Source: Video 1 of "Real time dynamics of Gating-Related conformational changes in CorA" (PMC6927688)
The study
The authors use high-speed atomic force microscopy (HS-AFM) to film single molecules of CorA, a pentameric magnesium channel from the bacterium Thermotoga maritima, in lipid membranes, and test how its structure responds to magnesium.

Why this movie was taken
It is part of the basic description of the sample. There are no cells: purified wild-type CorA was reconstituted into POPC/POPG (3:1) liposomes at low lipid-to-protein ratio, adsorbed onto mica in saturating (10 mM) magnesium and scanned in liquid. The tip's loading force was slightly increased during these overview scans. There is no fluorescent marker; colour reports height, from dark (low) to white (high), with a full colour range of 20 nm. Single panel, 444 nm wide, 200 pixels, recorded at 1 frame per second; scale bar 100 nm. No clock is printed, and the file contains repeated frames, so file frame number may not equal seconds.

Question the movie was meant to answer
What happens to the adsorbed proteoliposomes during scanning, and what surface structure and protein arrangement can be seen?

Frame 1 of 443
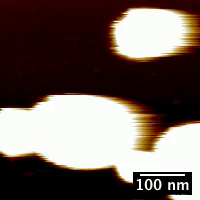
The system is a set of proteoliposomes, closed POPC/POPG bilayers densely loaded with CorA and resting on mica. From structural work, each CorA is a pentamer: two transmembrane helices per subunit surround the Mg²⁺ pore, and a large funnel-shaped domain projects into the cytoplasm. Mg²⁺ bound between neighbouring cytoplasmic domains holds the channel closed, so influx shuts itself off as internal Mg²⁺ rises. At 10 mM Mg²⁺ those sites should be occupied and the pentamers mostly closed and symmetric. The divalent ion probably also bridges anionic PG lipids to the negatively charged mica, promoting adhesion. The experiment asks whether these vesicles survive a slightly harder-pressing tip, and how CorA is arranged in the membrane they leave.

For now the proteoliposomes appear unopened. One roughly 150 nm across sits alone, while larger ones touch in a chain across low, nearly bare mica. All exceed the 20 nm height range, far above a single bilayer with CorA (probably about 10–12 nm), which fits closed vesicles or stacked membranes. The smeared flanks on one side are probably the tip failing to follow steep drops, so they do not show membrane spreading. No individual CorA can be resolved, because the tops are saturated.

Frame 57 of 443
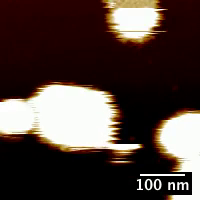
The isolated proteoliposome appears to have been caught giving way under the tip: across one sharp scan-line boundary, its saturated dome gives way to a flat, finely textured plateau within the 20 nm height range. If the slow scan runs toward the plateau side, which the abrupt step suggests, the vesicle was intact for the earlier lines and opened between two lines. The tip probably ruptured the upper membrane, letting the contents escape and leaving a CorA-packed sheet on the mica. The plateau is about as wide as the vesicle, so the sheet has not visibly spread; dense protein and Mg²⁺-assisted adhesion could both limit spreading.

In the chain, a small vesicle bridging two larger ones first becomes distinct, then breaks into streaks, so the tip is probably dragging or dismantling it. The large vesicles stay tall. Their trailing smears shorten, supporting the earlier tip-tracking explanation and fitting firmer contact, so their apparent narrowing need not mean membrane loss.

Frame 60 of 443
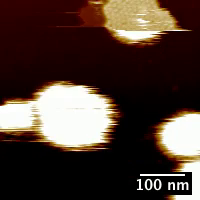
The isolated proteoliposome opens more fully, and its membrane now spreads on the mica. The CorA-textured sheet covers most of its former footprint and extends beyond it on one side, so the earlier view that it had not spread no longer holds. A tall cap persists in the scan lines on the other side of the sharp boundary. The first collapse was therefore probably partial, or the vesicle recovered or held more than one layer before giving way again.

A much lower, smooth patch appears beside the sheet, beginning close to the rupture line. Its low height suggests a lipid bilayer with little or no CorA, probably released or spreading from the torn edge while the crowded protein stays together. Bright streaks on the sheet may be loose membrane moved by the tip.

In the chain, the remains of the small bridging vesicle are gone, leaving nearly bare mica, so they were probably swept away. The large vesicles remain tall.

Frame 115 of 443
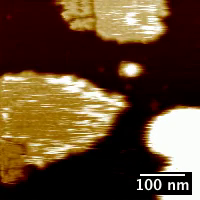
The large proteoliposome in the chain has now also collapsed, quickly and almost completely, into a flat, CorA-rich sheet that extends beyond its old outline and covers its smaller neighbour's position, so membrane from both may contribute. Its last tall cap flattened soon afterward, as did that of the first vesicle. Once flat, the sheet briefly showed regular rows of particles, which fits closely packed CorA pentamers in a lattice. Bright streaks then accumulated, especially near the edges, and now obscure those rows; loose membrane or protein dragged by the tip, or poorer tracking, could cause this without the lattice breaking up.

The low patches beside both sheets fill more slowly, from scattered islands to cracked plateaus approaching sheet height. CorA probably spreads into these lipid-rich bilayers and packs there, though deposited membrane fragments could look similar. This weakens my earlier idea that the protein stays behind.

A small, tall particle between the sheets is probably a resealed vesicle or fragment. The remaining large vesicles are still tall, so rupture is not simultaneous.

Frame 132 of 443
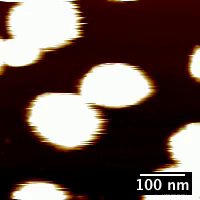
The scan window has moved onto neighbouring mica, where the proteoliposomes are still closed and tall, so the flat sheets have left the view rather than re-formed as vesicles. While it remained partly visible during the move, the collapsed sheet kept its outline, which fits membrane held firmly on the mica by Mg²⁺-assisted adhesion. The newly scanned vesicles, mostly about 100–150 nm across, are rounded and surrounded by nearly bare mica with no flat sheets. Adsorption in 10 mM Mg²⁺ is therefore not enough to open them promptly, supporting tip force, rather than spontaneous collapse, as the trigger for the earlier ruptures.

A small, lens-shaped body beside one large vesicle is no longer at its position relative to its neighbours, and a small vesicle now touches that large one. The tip probably pushed a weakly held vesicle or fragment aside; nothing shows fusion. CorA packing cannot be judged, because these tops exceed the height range.

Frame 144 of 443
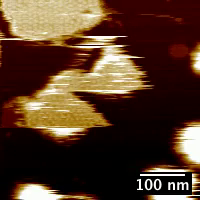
Three neighbouring proteoliposomes now open within about two distinct scans, in the same place where they had been standing closed, which strengthens the case that a harder-pressing tip ruptures them. The largest gives way first, partway through a scan: its upper part becomes a flat sheet while a tall cap remains across one scan line. The two in the centre first look narrower and ragged, perhaps from firmer tracking or deflation, then flatten too. The lower one still has a cap below its rupture line.

The largest sheet shows regular rows of fine particles, probably close-packed CorA pentamers, reinforcing the lattice reading. The two central sheets meet but keep angular, straight edges, as stiff, protein-dense membrane might; contact does not prove fusion. Beside the lower sheet, a smooth, low patch starts at the rupture line, and a small low disc lies farther off, probably protein-poor lipid released on opening. The small vesicle touching the largest is reduced to streaks, then lost, probably swept away or absorbed. Vesicles nearer the edges remain tall.

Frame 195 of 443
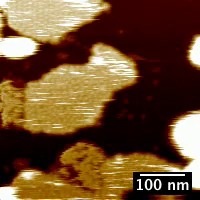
CorA now appears to move from the dense sheets into protein-poor lipid beside them. Two lower vesicles first collapse into flat sheets, leaving a smooth, low bilayer patch between them. This patch gains CorA-height texture first along the sheet border; branching clusters then reach across it, leaving cracks. The patch beside the central sheet fills the same way, but sooner. The isolated lipid discs never gain this texture: one shrinks away, a larger one disappears, returns and disappears again, as a mobile or tip-disturbed disc might, and a third, beside the lower sheet, stays low and smooth to the end. Filling only where a patch touches a sheet favours lateral diffusion and clustering of CorA over deposition from solution.

The central sheets rapidly become one continuous membrane, briefly showing particle rows, which suggests they joined. Their angular edges soon become rounded, so my stiff-membrane reading was premature: those edges probably captured collapse mid-scan. Streaks again obscure the rows.

A tall body, probably a vesicle, appears beside the largest sheet and stays closed, as does the large vesicle near the lower sheets, so scanning does not open every vesicle equally readily.

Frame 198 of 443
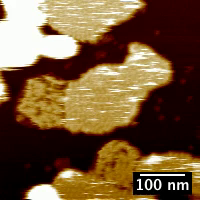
CorA-height material continues to fill the lipid patch between the two lower sheets. Within about one new scan, the open gap along the patch's incomplete side has largely closed, leaving a rounded plateau with narrow cracks. The scan window has also moved, now showing the whole patch beside the central sheet, including a nearly filled corner where smooth lipid remained before. Both patches are still more cracked than their parent sheets, so CorA has probably spread through them without yet packing as densely; the cracks may be residual lipid.

A small isolated lipid disc stays low and smooth through the same interval, which again favours lateral supply from the sheets over deposition from solution, although dragged fragments remain possible.

The central sheet keeps its outline, so its membrane remains firmly adsorbed. The newly visible tall mass shows that the "closed vesicle" beside the largest sheet touches a larger cluster; this is newly framed membrane, not re-formed vesicles.

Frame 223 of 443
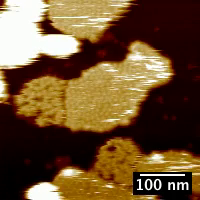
CorA in the lipid-rich patches keeps rearranging, while the parent sheets hold still. Beside the central sheet, the cracks change position and shape from one new scan to the next. CorA-height material there first thins, from roughly three-quarters of the patch to about 70%, then recovers scan by scan to just over 80%. The patch's outer margin meanwhile frays into faint, low-contrast texture, then regains CorA height and a rounder outline. Molecules or small clusters probably diffuse and re-cluster through fluid lipid, some too fast for a 1-second scan to resolve, so filling continues but with reversals. In the lower patch, which also becomes slightly fuller, a deep gap opens near its free edge by the end, again suggesting reversible packing, although tip disturbance is possible.

A narrow, low seam now separates each patch from an adjoining dense sheet, perhaps a lipid-rich boundary between loosely clustered and close-packed CorA. The central sheet keeps its outline and, where streaks thin out, shows fine, regular particles again, so the streaks had masked its lattice rather than destroyed it.

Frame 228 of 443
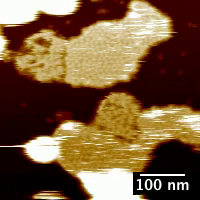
CorA in the lipid-rich patches keeps redistributing, and the two patches now change in opposite directions. Beside the central sheet, the patch opens a broad gap near its upper margin and its cracks widen, leaving thicker CorA-height clusters between them. In the lower patch, the deep gap near the free edge closes into a finer network. Opposite changes under the same tip and Mg²⁺ fit local diffusion and reversible clustering better than steady filling or loss, though tip disturbance could contribute.

The central sheet keeps its outline, fine particle texture and narrow seam with the patch, as expected if close-packed CorA is far less mobile.

The scan window has shifted again, showing that the two lower sheets join below their patch. A newly framed tall mass meets the lower sheet along a straight scan-line edge, so it is probably still-closed membrane, or a vesicle caught partway through collapse. The small tall vesicle beside that sheet remains closed.

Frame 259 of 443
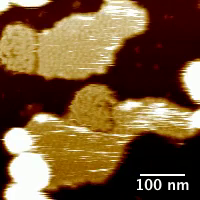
The tall membrane against the lower sheet collapses, extending the CorA-dense sheet across its former position. It first retreats at a straight scan-line edge, then flattens over the next few scans, so of my two readings, a vesicle caught partway through collapse now fits better. The small tall vesicle beside it stays closed. As the collapse finishes, another tall, rounded body appears below that vesicle, on previously bare mica. It is probably a neighbouring vesicle dragged or released into place, though resealed membrane is possible.

In the patch beside the central sheet, CorA reverses its recent opening: the broad gap breaks into smaller openings, then fine cracks, leaving about nine-tenths of the patch at CorA height. The lower patch also ends with a fine network after gaps briefly open near its seam. Reversible, diffusion-driven clustering with slow net filling fits both, while the central sheet and its seam persist.

The moved scan window brings back the large vesicle at the far end of the lower membrane, last in view around frame 195. It is still tall although its neighbours have flattened, so it resists the tip unusually well.

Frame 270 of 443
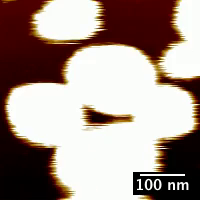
The system is back to its starting state only because the scan window has moved to fresh membrane: closed, tall proteoliposomes on nearly bare mica, with no sheets or lipid patches around them. They keep their outlines through the next few frames, although some of these may be repeats. A second shift then centres a cluster of about four large, touching vesicles without visibly changing those that remain in view. Again, membrane that has just come under the tip starts out closed, which supports rupture by scanning rather than by adsorption alone.

The cluster encloses a narrow, low gap, so its lobes are probably separate vesicles pressed together rather than one fused body. Mg²⁺ bridging between PG headgroups could hold them in contact, but crowding during adsorption would look the same. If these vesicles open, their touching bilayers could supply one large, continuous CorA sheet. CorA packing cannot be judged here because the vesicle tops exceed the height range.

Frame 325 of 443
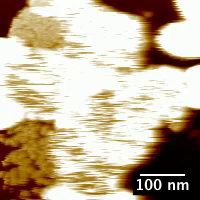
The clustered proteoliposomes collapse together and join into one broad CorA sheet, as I had guessed. After holding closed at first, several lobes and the vesicle above them flatten within a few scans, with tall caps briefly left at scan-line edges. Their central gap nearly closes, and regular particle rows appear across the sheet, fitting close-packed pentamers. A neighbouring vesicle stays tall.

Two smooth lipid patches then gain CorA-height material. The small one, largely enclosed by sheets, fills first, leaving a thin seam; the larger, open-sided one fills from the sheet border outward as branching clusters, ending as a cracked network. More bordering sheet per area would speed filling, so this supports lateral diffusion of CorA.

Streaks and tall material later bury most of the parent sheet but largely spare both patches. Long trailing smears return to the tall edges at about the same time, as in the opening frames, so the tip is following steep drops less closely. The patches crossed by the same scan lines still show separate clusters, so loose membrane or protein above the sheet probably adds to the effect; the lattice beneath could be intact.

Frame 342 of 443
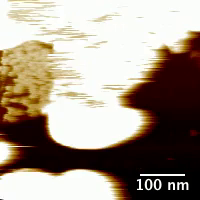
CorA in the larger, open-sided lipid patch packs more tightly, and does so unevenly. While the window holds still, the branching clusters thicken and their cracks narrow, although a gap opens at the lower end and then shrinks, so molecules still rearrange as the patch fills. By the end, CorA forms a nearly continuous layer beside the parent sheet, with open cracks mostly toward the free side and lower end. That gradient fits lateral supply from the sheet, with clusters farther out remaining looser. The small enclosed patch stays filled and uncracked until it leaves view, as expected for a crowded, confined membrane.

The window then shifts, revealing that the tall mass below the sheet is a rounded, probably closed vesicle, with others on nearly bare mica beyond it. The patch's apparent rise accompanies this shift and may reflect a new height baseline, so it is not evidence that CorA extended. Streaks still hide the parent lattice.

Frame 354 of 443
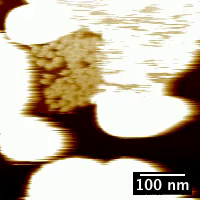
CorA in the lipid-rich patch keeps re-clustering, and the packing at its lower end becomes more compact. The two elongated gaps there close into narrow cracks within about one new scan, while the nearby closed vesicles and the patch's border with the parent sheet hold their positions. By the end that region is a tight mosaic of CorA-height clusters, but a small gap now lies nearer the sheet in a different place, so local diffusion and reversible clustering still fit better than simple one-way filling.

The window then shifts to show the patch's far side. Clusters there are looser, divided by a wide crack and fringed by low, smooth lipid, extending the density gradient away from the sheet. The tall, probably closed vesicles beyond are newly framed, so the patch is less open-sided than I described. Its apparent height drops with the shift, supporting a baseline change rather than CorA extension. Streaks still hide the parent lattice.

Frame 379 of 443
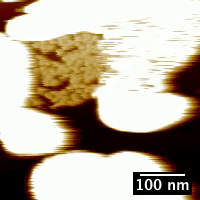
CorA keeps re-clustering in the lipid-rich patch, and its clusters now reach the far margin, where low, smooth lipid had fringed it. The path is not steady: large gaps first open across that far half, close partly as a new crack arcs around the lower cluster, then reopen along the margin before CorA-height material fills most of it. Clusters also appear, thin and return at the lower far corner. Because gaps move while the half beside the parent sheet stays comparatively compact, lateral diffusion and reversible clustering fit better than one-way filling, though the tip may help disperse loose clusters. By the end, prominent cracks lie inside the patch, so the density gradient I described is fluctuating rather than fixed.

The lower vesicles stay tall and probably closed. At the end, the upper vesicle's outline changes as tall material spreads above it, probably through tip-driven deformation or dragged membrane; fusion is not shown. The parent lattice remains buried.

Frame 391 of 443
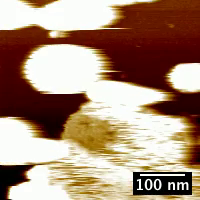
CorA stays densely packed in the small, confined lipid patch, while the larger patch remains loosely clustered. The scan window has moved in two steps along the same membrane island, so the membranes appearing here are newly framed, not newly formed. At the first step, the larger patch's near end still shows rounded CorA-height clusters, and an earlier crack there has widened into a deep gap, again fitting reversible clustering. The compact patch farther along is probably the small one I followed earlier. It is finely textured and uncracked on return, then shows a few faint, narrow cracks at its margins, so its protein may still rearrange slightly; tracking noise could look similar. One side meets bare mica, so it is only partly enclosed. The larger patch's lower height follows the baseline change, so it is not a CorA conformational change.

Vesicles around the island keep tall, rounded outlines, probably closed. Streaks from loose membrane or unstable tracking still hide the parent lattice.

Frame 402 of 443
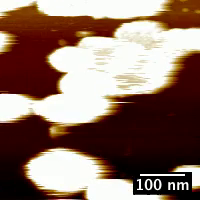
The membrane coming into view is not a fresh vesicle cluster: it is the lower sheet, its CorA-filled patch and the chain of closed vesicles followed up to frame 259, now reached from the other side as the window moves in two steps away from the second dense sheet. The small, rounded and larger vesicles sit in the same order along the sheet's flank and are all still tall, so none has opened since then. The sheet and patch were already flat and within the height range before. Almost all of this membrane first exceeds the range, then pale, streaked areas appear, with fine grain where the patch lies. A raised height baseline, together with loose material on the sheet, probably accounts for this, so nothing here shows a vesicle beginning to deflate. No lattice is resolved.

The small confined patch beside the second sheet keeps its fine texture until it leaves view, and the earlier faint marginal cracks are hardly visible, so they may have closed or been tracking noise. The nearby rounded vesicle keeps its outline, again showing that neighbours differ in resistance to the tip.

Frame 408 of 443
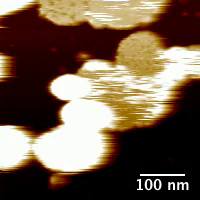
CorA that entered the lower lipid patch has stayed there as a compact layer. As the height baseline falls, the patch followed up to frame 259 returns to range as a rounded, even, fine-grained plateau, and the cracks it still had then are no longer resolved. Its protein has probably packed more completely, although looser tip tracking, shown by longer trailing smears, may hide the narrowest cracks. The adjoining sheet shows sheet-height areas between tall streaks that are heavier than before, which fits loose membrane or protein lying over a flat, CorA-rich bilayer; no new collapse is shown. The bare mica darkens at the same time, so the drop into range is mainly a baseline change.

The membrane at the upper edge is the central sheet with its own patch. That patch still carries small dark pits, probably lipid-rich gaps between CorA clusters, so it remains looser than the lower one.

The chained vesicles remain tall, and two meet at a narrow contact without visible fusion. Their taller outlines match a stretch of the whole scene, so they have not swollen.

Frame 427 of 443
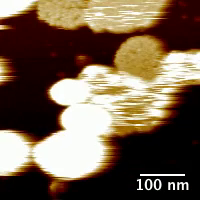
CorA in the patch beside the central sheet keeps rearranging, while the intact proteoliposomes along the lower sheet hold out against the tip. In the part of that patch still in view, the small pits fade, reappear elsewhere and end as a finer grain. This fits small lipid-rich gaps shifting as CorA re-clusters, although variable tip tracking could contribute. The central sheet beside it keeps its outline.

The compact lower patch stays rounded and fine-grained. Tall material draws back from its margin, while new streaks cross the adjoining sheet and leave sheet-height membrane between them. The tip is probably shifting loose membrane or protein over an already flat CorA sheet; the cover moves without clearing overall, and no lattice is resolved.

The chained vesicles stay tall throughout. The narrow contact between two of them weakens and then returns, which points to touching rather than fused membranes.

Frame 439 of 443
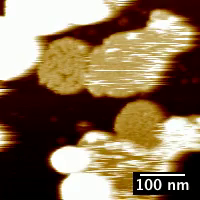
CorA keeps re-clustering in the patch beside the central sheet, which a window shift now shows whole. The patch outline holds while scattered pits give way to longer, branching cracks, one of them near the lower centre, so small lipid-rich gaps have probably merged or moved. It is nevertheless fuller than when last seen whole around frame 252: CorA-height material now covers nearly all of it, against about nine-tenths then, although looser tip tracking may hide the finest cracks. Net filling with local reversals therefore fits better than exchange alone. Both this patch and the compact lower one escape the streaking that crosses their parent sheets.

The tall mass beyond the patch now reaches the patch margin, covering a strip of mica that was bare at frame 252. Closed membrane has probably been pushed or has spread toward the patch, though a longer tip smear would add to the apparent width.

On the central sheet, tall material near its narrow end breaks into streaks and exposes more sheet-height membrane, probably as the tip shifts loose membrane. A similar strip appears beside the small vesicle of the chain.

The chain vesicles still in view remain tall. The slight height drop across the scene follows the baseline.

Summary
CorA is a pentameric Mg²⁺ channel, here packed densely into lipid vesicles on mica in 10 mM Mg²⁺, which should favour its closed state. The file shows about 74 distinct scans, each repeated about six times, so times are frame numbers. Vesicles start closed and tall (frame 1). Scanning flattens one (54–66), a larger neighbour (by 66), three more (138–150), two lower ones (150–168), another beside them (228–240) and a cluster (282–306), while others stay closed. Opened vesicles become flat CorA sheets, briefly showing particle rows, and touching sheets join.

Smooth, low lipid patches appear beside many sheets and gain CorA-height clusters from the shared border (144–198, 294–325), probably as CorA diffuses in. Clusters then rearrange reversibly (198–259, 325–391) while the patches slowly fill.

At the end (402–439) the window returns to membranes followed up to 259. The sheets, patches and adjoining closed vesicles match in layout. The lower patch is then compact and even; the upper one is fuller than before but still cracked.

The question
The movie answers the first part fairly clearly. Adsorbed proteoliposomes can stay closed at first, then collapse during scanning into flat, firmly held sheets. Abrupt scan-line boundaries and fresh areas that start closed implicate the tip. Every clear collapse also falls between about frames 54 and 306, while trailing smears are mostly short (roughly 20 nm). The smears are longer at the start (over 40 nm) and again later (over 30 nm), so firmer tip contact coincides with rupture. Force itself is not shown and there is no separate lower-force control, so causation is not proven.

Structure is answered partly. Dense sheets show regular particles about 11–13 nm apart (72–84, 150–162, 294–306), probably close-packed CorA pentamers, beside looser, cracked clusters in lipid-rich patches (259, 379, 439). Individual subunits, exact lattice symmetry and which face is exposed are not resolved. Streaks often hide the lattice, and the 20 nm range saturates on vesicles.

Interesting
1. Patches touching sheets fill from the border, whereas isolated discs stay low. CorA probably diffuses across a continuous bilayer and clusters reversibly. Higher-magnification recordings from the same study (Video 2) show mobile, flower-shaped CorA seen from its intracellular side in such membranes, which supports this. I am fairly confident about filling, moderately about mechanism. Faster scans tracking single particles, at several forces and lipid-to-protein ratios, would separate diffusion from tip dragging.

2. Narrow seams divide patches from sheets (204–259), and streaks cover sheets but largely spare patches, most strongly after 312 when tip tracking also loosens. The two could differ in packing, CorA orientation or loose material above. In Video 2, a low trench likewise separates mobile CorA from smoother membrane. Confidence in the contrast is moderate; its cause is a guess. High-resolution imaging of both, before and after gentle washing, plus antibodies or protease against the cytoplasmic domain, would test this.

3. Some vesicles resist the tip: the small and rounded ones beside the lower sheet are tall at both 259 and 439, and a large one nearby is still tall at 259 after its neighbours opened. Size, protein density or multiple bilayers could explain this. I am confident they persist, not why. Force curves on individual vesicles, with cryo-EM of the same preparation to count bilayers, would help.

